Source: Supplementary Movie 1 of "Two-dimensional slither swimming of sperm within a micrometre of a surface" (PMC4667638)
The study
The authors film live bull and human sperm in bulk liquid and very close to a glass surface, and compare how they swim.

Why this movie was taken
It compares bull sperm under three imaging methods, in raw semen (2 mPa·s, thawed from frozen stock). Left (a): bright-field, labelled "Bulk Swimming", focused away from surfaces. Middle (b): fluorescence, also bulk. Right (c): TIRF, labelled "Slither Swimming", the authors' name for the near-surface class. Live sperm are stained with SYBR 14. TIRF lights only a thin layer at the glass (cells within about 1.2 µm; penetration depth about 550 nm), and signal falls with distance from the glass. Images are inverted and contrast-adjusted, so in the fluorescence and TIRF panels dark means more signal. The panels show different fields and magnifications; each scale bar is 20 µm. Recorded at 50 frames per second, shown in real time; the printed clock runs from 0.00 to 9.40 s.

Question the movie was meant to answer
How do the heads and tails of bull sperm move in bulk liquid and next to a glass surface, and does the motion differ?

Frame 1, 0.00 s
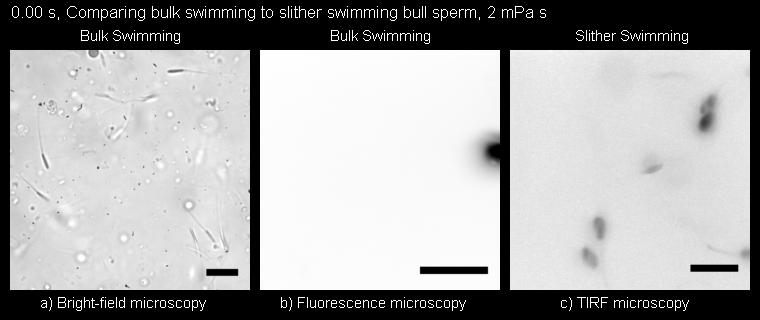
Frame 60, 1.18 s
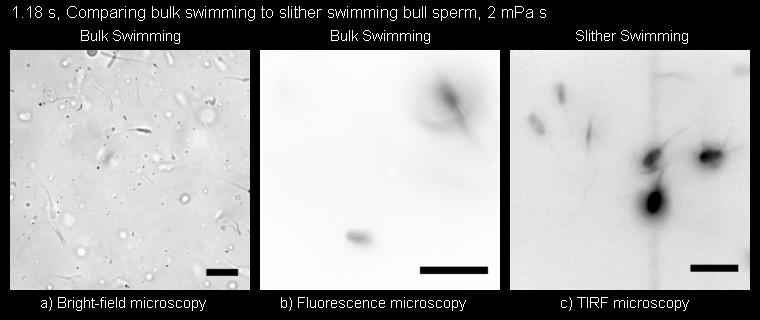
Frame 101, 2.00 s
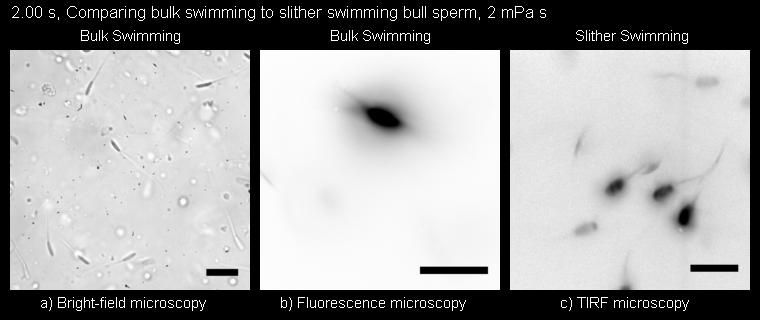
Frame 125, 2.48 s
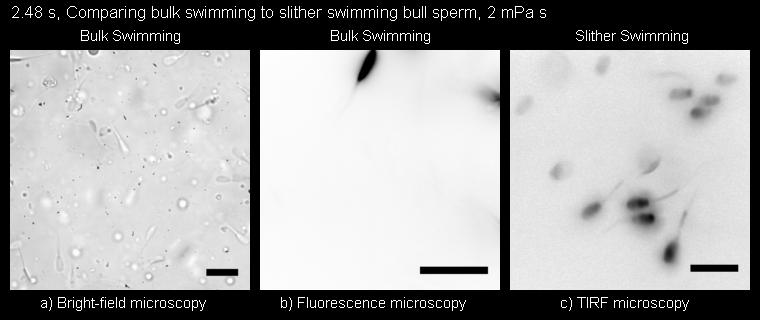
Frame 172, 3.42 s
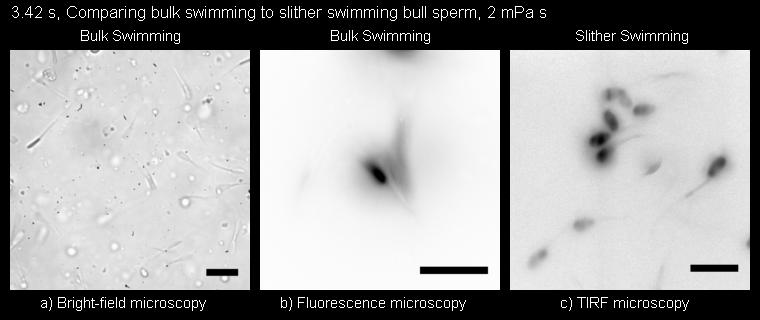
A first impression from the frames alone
Near-wall sperm paths seem to curve mostly the same way (counter-clockwise as displayed). Seen: head positions read by eye from the contact sheets show left-turning paths. The crossing swimmer goes from rightward to up-right (about frames 95-172). The strongly signalling cell entering from the lower edge goes up-right, then up, then up-left (about 256-349). The cell that meets the wedge head goes down, then down-right (about 336-430). One of the later parallel upward swimmers goes up-right, then up-left (about 390-467). The trio member that turns at 4.3-5.1 s goes down, then right. Others look nearly straight, and only the former edge-on head might turn the other way. Rough turning is about 30-40 degrees per second. The cells head in different directions, and the stalled head stays in place while others turn, so bulk flow explains this poorly. Known: sperm of several species circle near walls with a preferred handedness, often attributed to rolling or a chiral beat. Inference: these heads do not visibly roll. An asymmetric planar beat should turn cells either way, depending on which flat face touches the glass. A shared handedness would therefore imply that one face is preferred, or that a suppressed rolling torque remains. The notes mention curved paths but not a common handedness.

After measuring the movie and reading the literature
Bull sperm at glass lean counter-clockwise
Bull sperm swimming within about a micrometre of the glass curve left more often than right (13 of 18 clean tracks here, too few to prove it alone), and the source paper already reports this preference as more than 74% of 170 cells.

Bull sperm that swim pressed against glass leave curved tracks, and the first reader suspected that most curve the same way. The main movie leans that way but does not prove it. Of 26 usable head tracks 16 turned counter-clockwise and 10 clockwise, which chance could give. Shape filters left 13 of 20, and removing poor tracks by eye left 13 of 18, with a mean left turn of 17 degrees per second (interval 2 to 30). That last step was taken after a first look and mostly removed clockwise tracks, so it should be weighed lightly. Four of the five cells the reader named do turn left, at 24 to 55 degrees per second; the fifth is uncertain. At least one clear cell turns right.

The lean becomes convincing with the second bull movie. Counting neighbours that swim together once, 35 of 51 groups turn counter-clockwise over the two recordings (p=0.011). The same stuck objects appear in both, so this is probably one field filmed twice and not two chambers. Human sperm under the same imaging lean the other way, 28 of 36 clockwise, although the middle viscosity is weak on its own. A stalled wedge-shaped head moves by no more than about 1.3 micrometres and does not steadily rotate, and a mirrored copy of the movie gives the exact opposite result. Drift and tracker bias therefore explain it poorly. The bulk panels could not be used as a control.

The source paper already reports this. It counts more than 74% of 170 bull sperm counter-clockwise seen from below, and human sperm clockwise in 56 to 75%, and plots both in Figure 4a. The other figures and the supplement add drawn tracks but no further count of direction. My counts are compatible with 74%.

The cause is not seen in these movies. The authors name the species' direction of flagellar wave rotation and a bend that is larger on one side. The reader's idea that a suppressed rolling tendency remains is close to that account. The idea that one face of the head is preferred is untested, since no face is marked. In mouse sperm the face shown does fix the turn, and bovine sperm that stop rolling circle through beat asymmetry, so it remains reasonable but unsupported.

Verdict: a real but ordinary finding, already counted, plotted and discussed in the source paper. What I add is a re-measurement with the same sign in both species. Interest is low.

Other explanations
1. Chance: cannot be excluded from the main movie alone (13 of 20, p=0.12 by Wilcoxon without hand exclusions). About 5% once Movie 3 and the paper's n=170 are added.
2. Flow or stage drift: about 2%. The wedge stays put and does not steadily turn; cells head all ways.
3. Tracker bias: about 1%. The mirrored movie gives the exact opposite; human movies run CW. A mirrored display would rename the sign only; the sign matches the paper's 'observed from below' and Fig. 4a.
4. Within the broad account, residual rolling torque as sole cause: about 25%, untested. It is close to the authors' first factor.
5. Within the broad account, a preferred head face with an asymmetric planar beat: about 20%, untested in bull. In mouse, the cheek shown fixed the turn direction in more than 50 cells (PMC4354980).

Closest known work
PMC4667638 (the source, opened): the same finding in the same experiment, larger count, with an explanation. Nothing new is left except my independent re-measurement from the released movies; 13 of 18 and 30 of 45 are both compatible with 74% (p=0.79 and 0.31).
PMC4354980 (opened): non-rolling mouse sperm circle CCW or CW according to the cheek shown. Same link between no rolling and turning; other species, not the TIRF layer.
PMC8387022 (opened): bovine sperm that stop rolling circle because of beat asymmetry; rare rolls switch CW and CCW. Same species group and mechanism class; rolling suppressed by viscosity or viscoelasticity.
PMC13187331 (opened): bull sperm trapped at pillars, 85 +/- 11% CCW. Same species and named sense; different geometry and fluid.

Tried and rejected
First linking run joined swapping cells; relinked with intensity continuity and inspected doubtful and named tracks. Track 167, first dropped on its path, hops between heads in a crowd when viewed. Wedge registration over all blocks failed because passing cells dominated; repeated on quiet blocks. Searched for footage shared by the two bull movies: background objects match, frames do not (best correlation 0.67). Slope and chord measures agree in sign in 19 of 20 main-movie and 40 of 45 Movie 3 tracks. Fastest human turning is at 250 mPa.s (median -69 deg/s), but that is 13 tracks in one field, not pursued as a viscosity effect.

